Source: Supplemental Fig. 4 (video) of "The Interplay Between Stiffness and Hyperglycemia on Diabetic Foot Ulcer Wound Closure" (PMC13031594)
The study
The authors grow adult human dermal fibroblasts (HDFa) on fibronectin-coated PDMS around a 1 mm cylindrical mask, remove the mask to leave a circular cell-free gap, and film the cells. They compare substrate stiffness (about 57 or 90 kPa, modelling normal or diabetic sole skin) and glucose level (about 5.5 or 11.1 mM).

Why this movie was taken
It follows one first-line cell, labelled Cell1 (white arrowhead), in a wound on the stiffer substrate with diabetic glucose (DsDg). The view is a single phase-contrast panel showing part of the wound. Circles and lines are TrackMate spots and tracks, detected from nuclei stained with SPY595-DNA; the fluorescence itself is not visible here. Track colour probably reports mean track speed, as in the paper's other track videos. The dashed arc is presumably the starting wound edge. Other arrowheads and text were added by the authors. Images were taken every 10 min with a 10x objective; the printed clock runs from 0 to 27 h. The scale bar length is not stated.

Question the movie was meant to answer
How does a cell at the front of the wound move over time, and how does its path relate to the cells around it?

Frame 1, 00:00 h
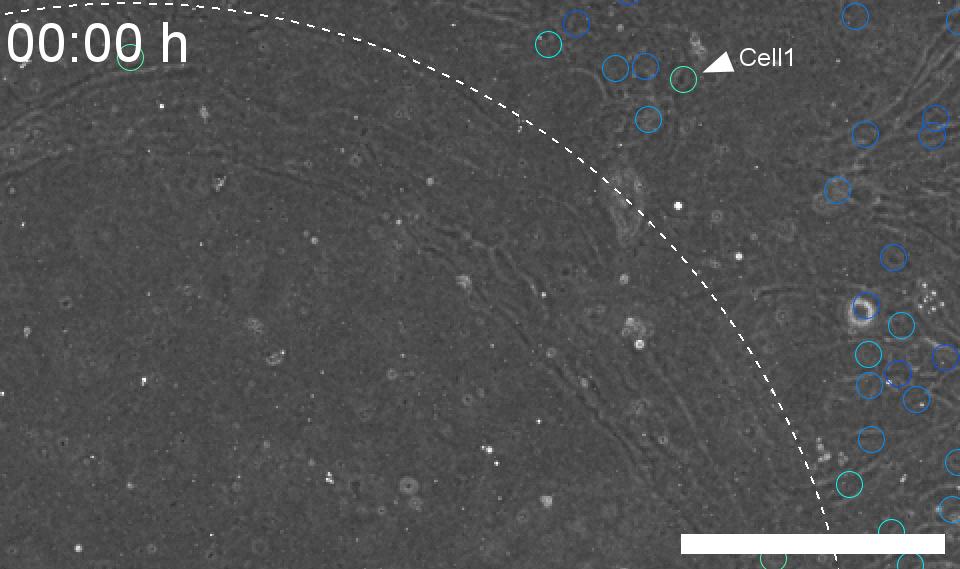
Dermal fibroblasts border a circular gap that they will be expected to close by crawling. In fibroblasts generally, actin polymerisation pushes a lamellipodium forward, integrins grip fibronectin, and myosin II contraction pulls the nucleus and rear along. Unlike epithelial sheets, fibroblasts hold each other loosely, so front cells can steer as individuals while crowding and contact with neighbours bias them toward open space. Stiffer substrates typically promote larger adhesions and traction, whereas high glucose can impair migration. Here both diabetic-like conditions act together, and Cell1 tests how one front cell moves among its neighbours.

At 0 h, nearly all tracked nuclei lie outside the presumed starting edge, so the gap is essentially unpopulated. Two tracked nuclei already sit just inside the arc, so the boundary is not perfectly clean. Cell1 starts outside it in a small loose group, with a few neighbours nearer the gap. Farther back, spindle-shaped fibroblasts are more crowded and partly aligned. One tracked cell is rounded and phase-bright, either entering mitosis or poorly attached; a single frame cannot say. Faint strands inside the gap roughly follow the arc. One tracked nucleus lies beside one of them, so that strand may be a cell's own elongated body; the rest carry no tracked nuclei and are probably marks or residue from the mask on the PDMS. No migration can be judged yet.

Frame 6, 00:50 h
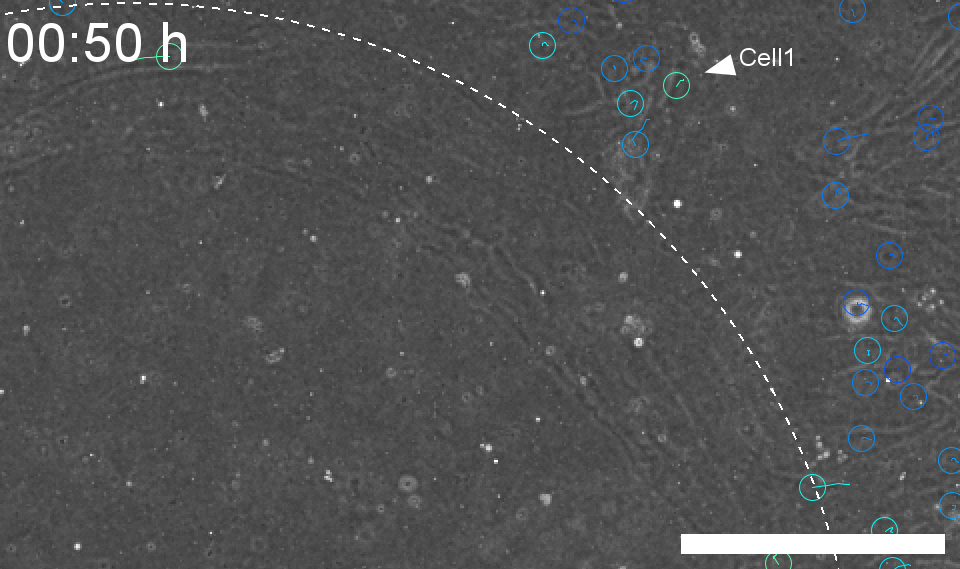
Fibroblasts have begun to move toward the gap, but individually rather than as a sheet. Cell1 barely moves at first, then drifts gapward by a fraction of its spot's width. A neighbour ahead of it advances much farther, while the broad, flat process in front, probably its lamella, draws back slightly. That suggests contraction is pulling the nucleus forward faster than the leading edge extends.

A second nucleus is detected beside that neighbour at 20 min and the two separate. They were probably overlapping nuclei that became resolvable, since no mitotic rounding preceded this; division is less likely.

Farther around the wound, another front fibroblast reaches the arc on a nearly straight path, whereas many crowded cells behind barely move. The phase-bright cell stays rounded, so mitosis and poor attachment both remain possible.

One nucleus already inside the arc glides parallel to the wound edge along a faint strand that is probably its own elongated body. The other strands stay exactly where they were, as marks on the substrate should.

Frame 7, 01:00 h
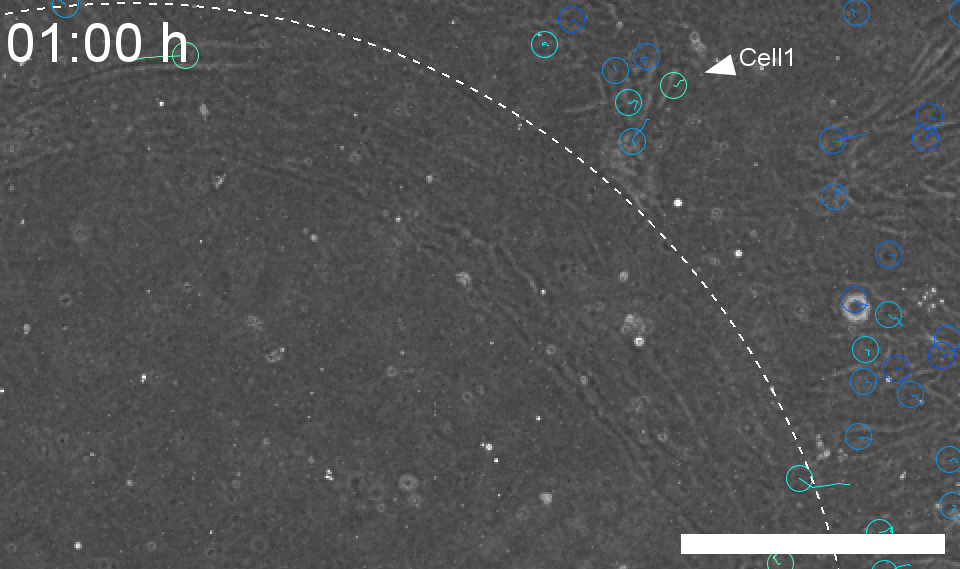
Migration stays uneven from cell to cell, with no coordinated advance. The fibroblast that had reached the arc now carries its nucleus clearly into the gap, veering obliquely so that it moves partly along the edge as well as inward. If the arc marks the 1 mm mask, this step is roughly 11 µm in 10 min, brisk for a fibroblast. It may reflect contraction hauling the nucleus forward, perhaps after the rear released. The turn probably means a new protrusion has become dominant, though its lamella is too faint to confirm this.

The nucleus already inside the gap also keeps sliding along its strand, supporting the elongated-cell reading. It follows the wound edge rather than heading inward.

Cell1 creeps only about 2 µm, much its earlier pace, so its drift continues without becoming a run. The neighbour ahead of it slips slightly sideways and stops advancing. The rounded cell stays rounded. A newly detected nucleus in the crowded zone is probably one that was missed or overlapped before, since no division was visible there.

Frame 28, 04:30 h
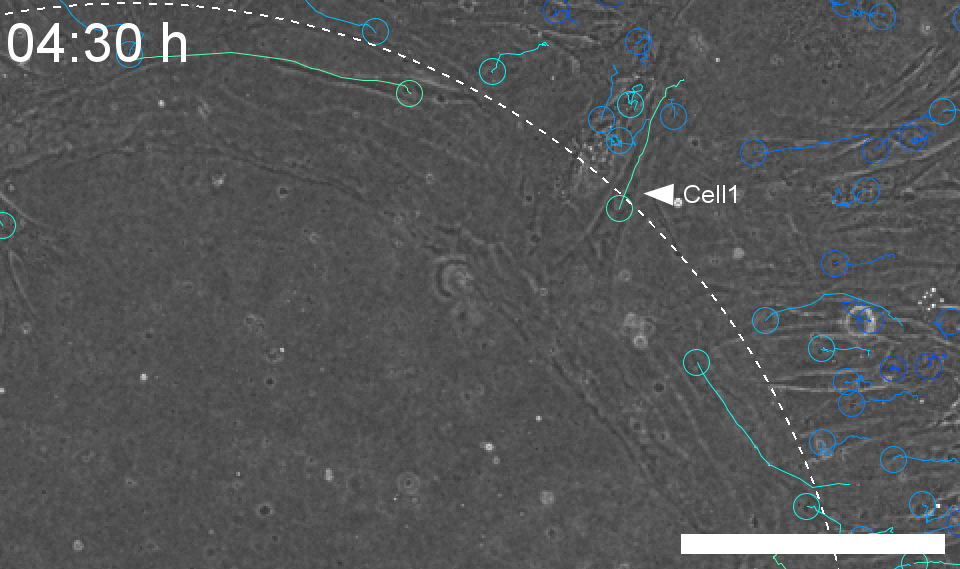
Cell1 has switched from hesitation to a persistent run and entered the gap. It creeps until about 02:20, surges roughly 24 µm in 20 min, then moves almost straight down the side of its group at a slower, variable pace, overtaking the neighbour once ahead of it and crossing the arc just after 04:00. If the arc marks the 1 mm mask, that averages about 35 µm/h. Probably one front became dominant, and an early rear release freed the nucleus: thin processes now reach into the gap ahead of it. Its neighbours mostly jostle in place, so proximity has not coupled their movement. A nucleus newly detected near Cell1's old position as the run starts leaves overlap or a tracking switch possible.

The oblique fibroblast now travels almost entirely along the edge, holding about 25-35 µm inside the arc, as does the strand-following cell. Both run parallel to the fixed circumferential marks, so contact guidance by topography or residue is a plausible steer; fibroblasts elongate and migrate along grooves in other work [PMC10709656]. Another fibroblast crosses the arc behind the oblique cell. Farther back, elongated cells advance more slowly toward the gap, one curving past the rounded cell. That cell has stayed round for 4.5 h, making normal mitosis unlikely and poor attachment, damage or mitotic arrest more plausible.

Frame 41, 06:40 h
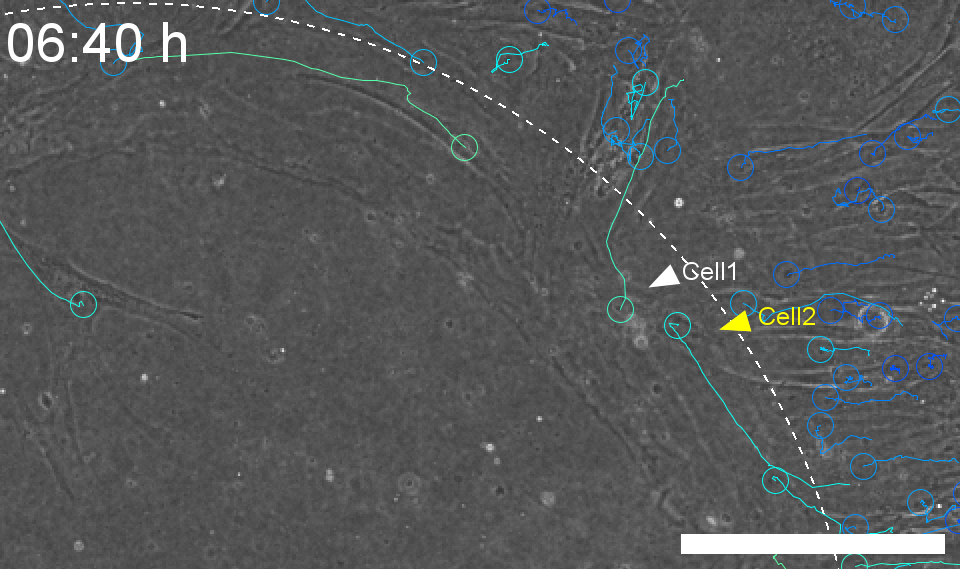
Cell1 keeps up its persistent run, now about 55 µm inside the gap at a similar average speed (roughly 34 µm/h if the arc marks the mask), so its motility machinery stays polarised. It steers, though: after about 05:20 it swings to run nearly parallel to the wound edge, then heads inward again, closing on the oblique fibroblast, now labelled Cell2.

Cell2 slows sharply and, by 06:40, edges back slightly, with about 40 µm between the two nuclei. Fibroblasts this long can touch well before their nuclei meet, so this may be early contact inhibition, in which contact locally suppresses Rac-driven protrusion. However, Cell2 began slowing from about 04:40, when Cell1 was still roughly 100 µm away, no junction is resolved, and Cell1 has not yet turned away; an ordinary pause is possible.

The fibroblast behind Cell2, already just inside the arc, moves about 15 µm deeper close to Cell2's earlier path and then stops. The strand-following cell pauses, then turns inward. A fibroblast from another part of the wound slows behind a long process. Cell1's old neighbours still jostle outside the arc, and the rounded cell remains round.

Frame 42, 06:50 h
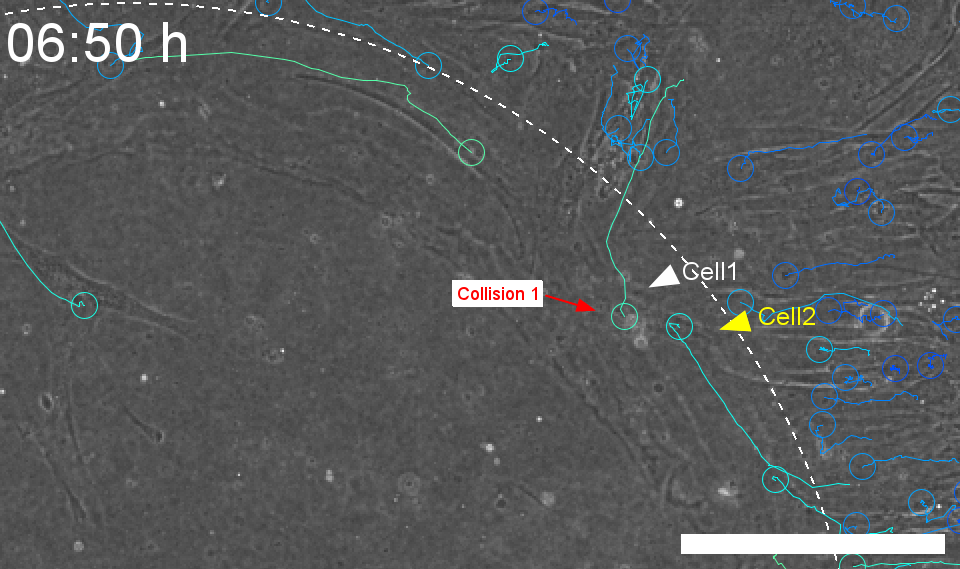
Cell1 and Cell2 are now in what the authors mark as their first collision, but Cell1 has not yet responded by stopping or backing away. Its nucleus advances about 6 µm in this 10 min if the arc marks the mask, close to its earlier pace, and the step bends slightly toward Cell2's side. Cell2 stays almost stationary, with only a tiny further retreat, so the nuclei remain roughly 40 µm apart. Any contact is therefore probably between lamellae or thin processes, although their meeting point is not resolved.

In fibroblasts generally, contact inhibition takes time: protrusion collapses locally, then a new front must form elsewhere before the nucleus follows. Cell2's stall fits the first stage, but one interval cannot separate it from a pause.

The strand-following cell keeps gliding along its long axis, so motility has not slowed generally. The cell trailing Cell2 hardly moves.

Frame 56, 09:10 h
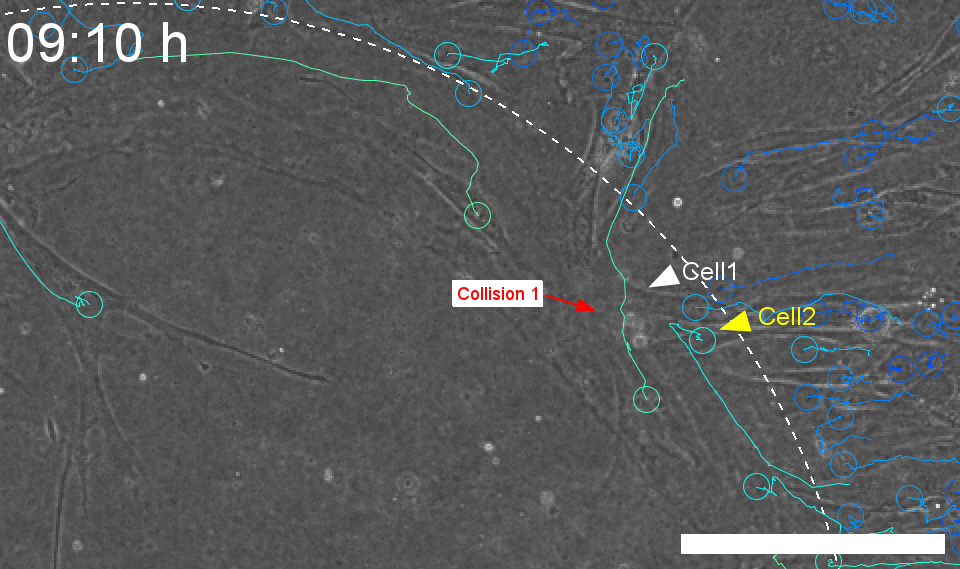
The first collision fits contact inhibition, and it is asymmetric. Cell2's nucleus backs away almost 20 µm toward the wound edge by about 08:00 (if the arc marks the mask), then stalls, making an ordinary pause less likely. Cell1 slows, hesitates from about 07:40 to 08:20 with a slight backward step, then runs past Cell2 at roughly 45 µm/h, mostly along the edge. By 09:10 a curved margin, probably Cell1's own, faces the open gap on the side away from its neighbours. Probably contact suppressed protrusion on the shared side, while Cell2 formed no lasting new front. Recoil from tension in a retracting process could also explain Cell2's retreat, and Cell1 hesitates right beside a fixed clump that may have obstructed it; the junction remains unresolved.

Another fibroblast crosses the arc and closes behind Cell2, perhaps helping confine it. One of Cell1's old neighbours reaches the arc near Cell1's path, so that group is no longer merely jostling. The strand-following cell turns inward, while the fibroblast deep in the gap extends a long process by tens of micrometres although its nucleus barely moves: protrusion and nuclear translocation are uncoupled. The long-rounded cell begins to lose its sharp bright rim after about 08:10 without an obvious division.

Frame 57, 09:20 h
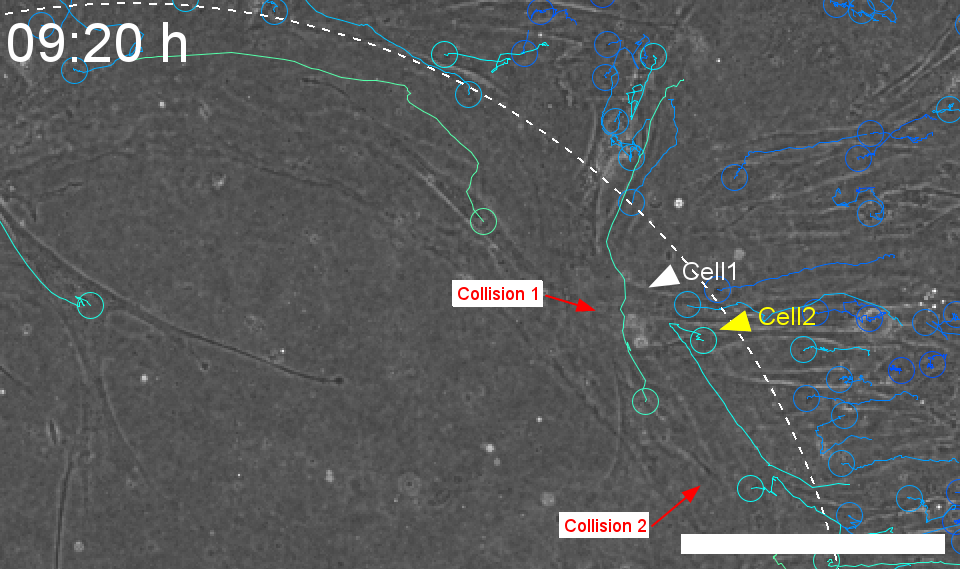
Cell1 has come to an almost complete stop as it meets a second neighbour, in what the authors mark as its second collision. After running past Cell2, its nucleus moves only 1-2 µm in this 10 min, if the arc marks the mask. The approaching fibroblast, which had crossed the arc behind Cell2's former path, still advances about 4-5 µm toward it. Their nuclei remain roughly 95 µm apart, farther than in the first collision, so any contact is probably at the tips of long processes. A thin process, probably Cell1's, lengthens by about 15 µm to the marked site while its nucleus stays put, but no junction is resolved. At the same time the curved margin facing the open gap becomes clearer, so Cell1 seems to hold two protrusions in different directions.

The stall could therefore reflect local contact inhibition or a tug between competing fronts; one interval cannot exclude a pause, and neither cell has backed away. Cell2 stays put, while the fibroblast behind it moves inward about 6 µm, as does the strand-following cell, so the slowing is not general. The deep fibroblast's process lengthens about 10 µm with its nucleus almost still, further evidence of uncoupling.

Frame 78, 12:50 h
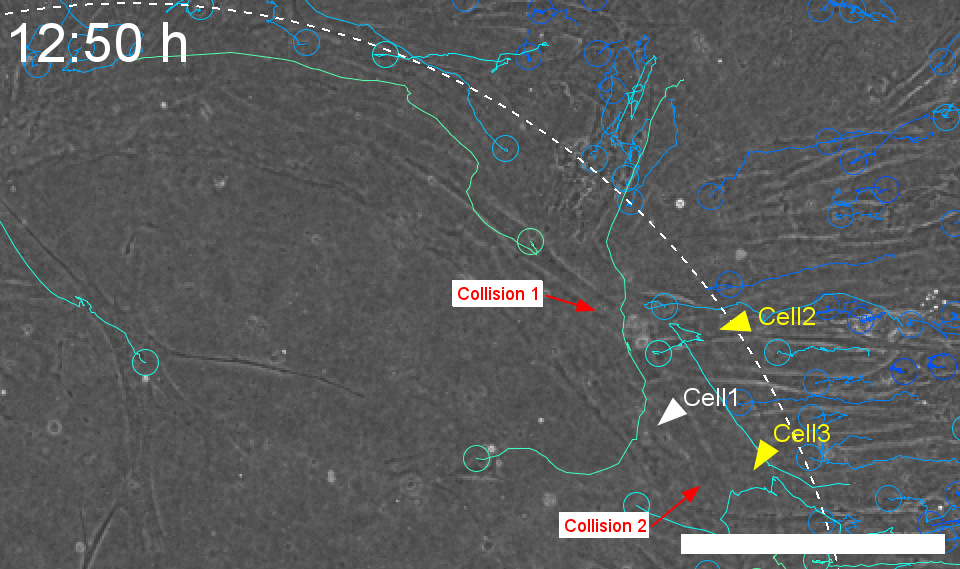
Cell1 leaves the second collision by changing course, which fits contact inhibition better than a pause. It resumes within 40 min, then swings roughly 90° away from its neighbour, now labelled Cell3, into open gap. The thin process toward Cell3 is no longer visible by about 10:00, whereas the curved margin facing the gap persists and the nucleus runs along it from about 10:10. If the arc marks the 1 mm mask, Cell1 reaches about 60 µm/h through the turn, then slows to about 30-40 µm/h. Because that gap-facing margin was already there at 09:10, contact probably tipped a choice between existing fronts, perhaps by suppressing Rac-driven protrusion on the shared side, rather than creating a new one. Spontaneous steering remains possible, since no junction is resolved.

Cell3 nearly stalls until about 10:30, sidesteps along the wound edge, then from about 11:40 heads inward at up to 70 µm/h behind Cell1, perhaps released as Cell1 left.

Cell2 also creeps inward past its earlier farthest point, so its retreat after the first collision was temporary.

The strand-following cell glides toward this group and stalls by about 11:00. The deep fibroblast's nucleus finally advances about 50 µm while its process tip barely extends: its protrusion preceded translocation by hours.

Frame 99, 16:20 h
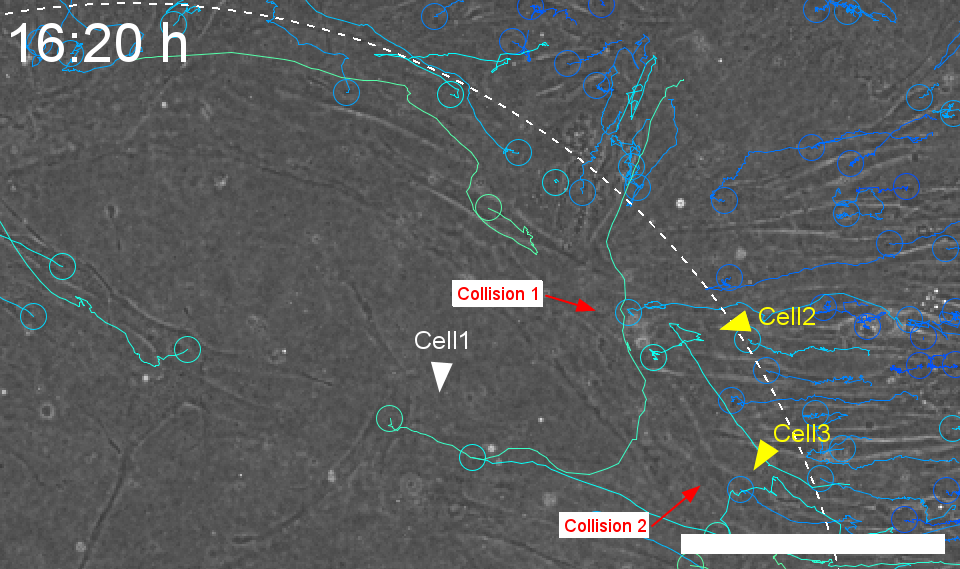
Cell1 is losing its run while Cell3 catches up from behind. If the arc marks the 1 mm mask, Cell1 advances at about 25-30 µm/h until 14:40, then slows and nearly stalls by 15:40. Its protrusion has not stopped, however: from about 14:00 a process, probably Cell1's, grows obliquely to its heading, reaching about 100 µm by 14:30 and more than that by 16:20, while the nucleus lags. Cell1's body thus comes to lie across its own path, and competing ends could explain the stall. Contact with the deep fibroblast's long process is an alternative, since that tip lies only a few tens of micrometres from Cell1, but no junction is resolved.

Cell3 slows around 14:00-15:10, then recovers along almost the same route, narrowing their nuclear spacing from about 110 to 60 µm. It might be following Cell1's trailing process or deposited matrix, or simply sharing access to open substrate.

The strand-following cell ends its stall by backing along its long axis, fastest after 15:40, suggesting its rear became the new front. Cell2 merely jostles while a fibroblast beside it reaches Cell1's old path.

The deep fibroblast advances again, and two more nuclei enter view behind it, so closure proceeds from another part of the wound. In the crowd a cell rounds up brightly for about 20-30 min around 15:00 and flattens again, probably a mitosis, though neighbouring nuclei overlap too much to confirm two daughters.

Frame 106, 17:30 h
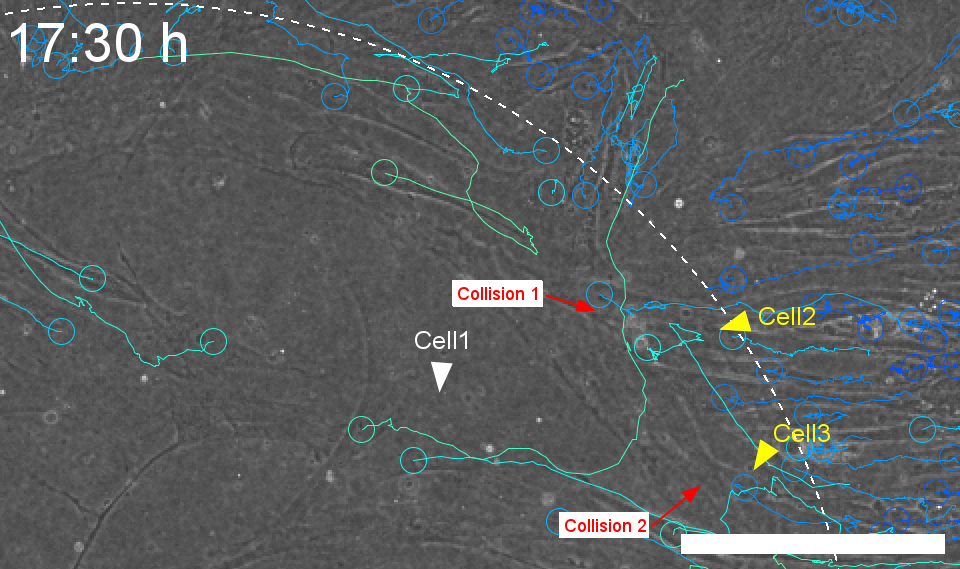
Cell1's near-stall proves temporary: it creeps onward into the gap at about 18 µm/h, if the arc marks the mask, so it remains motile but translocates weakly. Its body is stretched across its direction of travel, with the long oblique process still out and a second curved process rising from the opposite end, so two fronts may be pulling against each other. The deep fibroblast and two cells behind it advance steadily from the opposite direction, bringing its nucleus from roughly 145 to 120 µm from Cell1's. Cell1's renewed creep argues against firm contact arrest, though process contact could still be slowing it.

Cell3 accelerates after 16:40, averaging about 33 µm/h and closing to roughly 40 µm behind Cell1. Neither turns aside, so proximity alone does not trigger repulsion; front-to-rear approach may inhibit less than a head-on meeting. Another tracked fibroblast emerges near Cell3's route, consistent with guidance by tracks or matrix, or simply access to free space.

The strand-following cell retraces its long axis for about 70 µm, fastest before 17:00, supporting repolarisation rather than recoil. Cell2 jostles, while the fibroblast beside it crosses Cell1's old path, the space Cell1 vacated.

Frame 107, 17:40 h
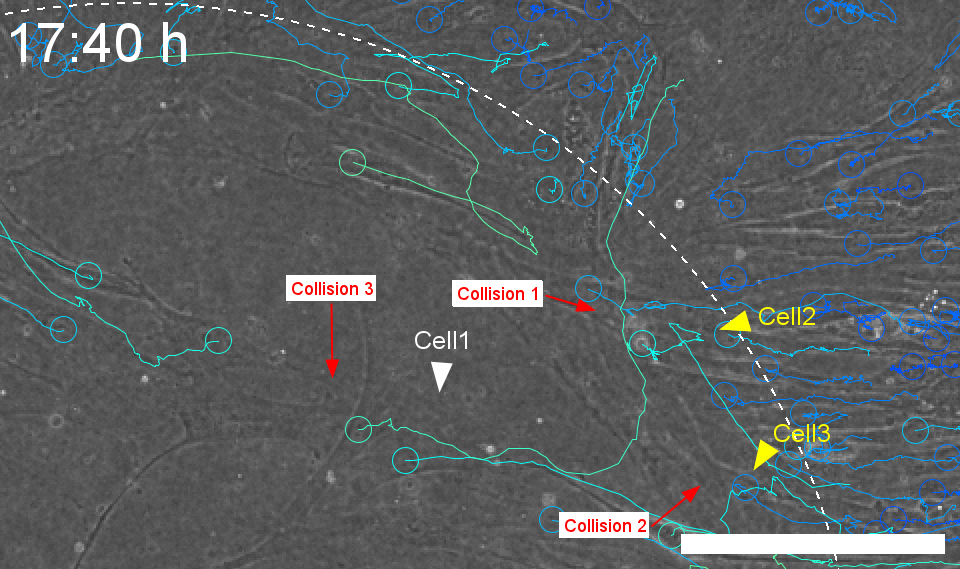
Cell1 is in what the authors mark as its third collision, with the deep fibroblast approaching from the opposite side the probable partner. If the arc marks the 1 mm mask, Cell1's nucleus creeps 2 µm in 10 min while the deep fibroblast's advances 3 µm; they remain about 110 µm apart. Contact would therefore probably involve thin fronts or processes, though no junction is resolved. Cell1's earlier slowing could reflect contact before this label, but neither nucleus has recoiled. Cell3 still gains about 5 µm from behind, so Cell1 may soon have neighbours on two sides.

The strand-following cell's nucleus surges about 23 µm along its long axis, outpacing its earlier fast phase. The broad, rounded front ahead, probably its lamella, barely advances, so contraction or rear release probably moves the nucleus through an already extended cell. The fibroblast beside Cell2 also gains about 8 µm, showing that slowing is local.

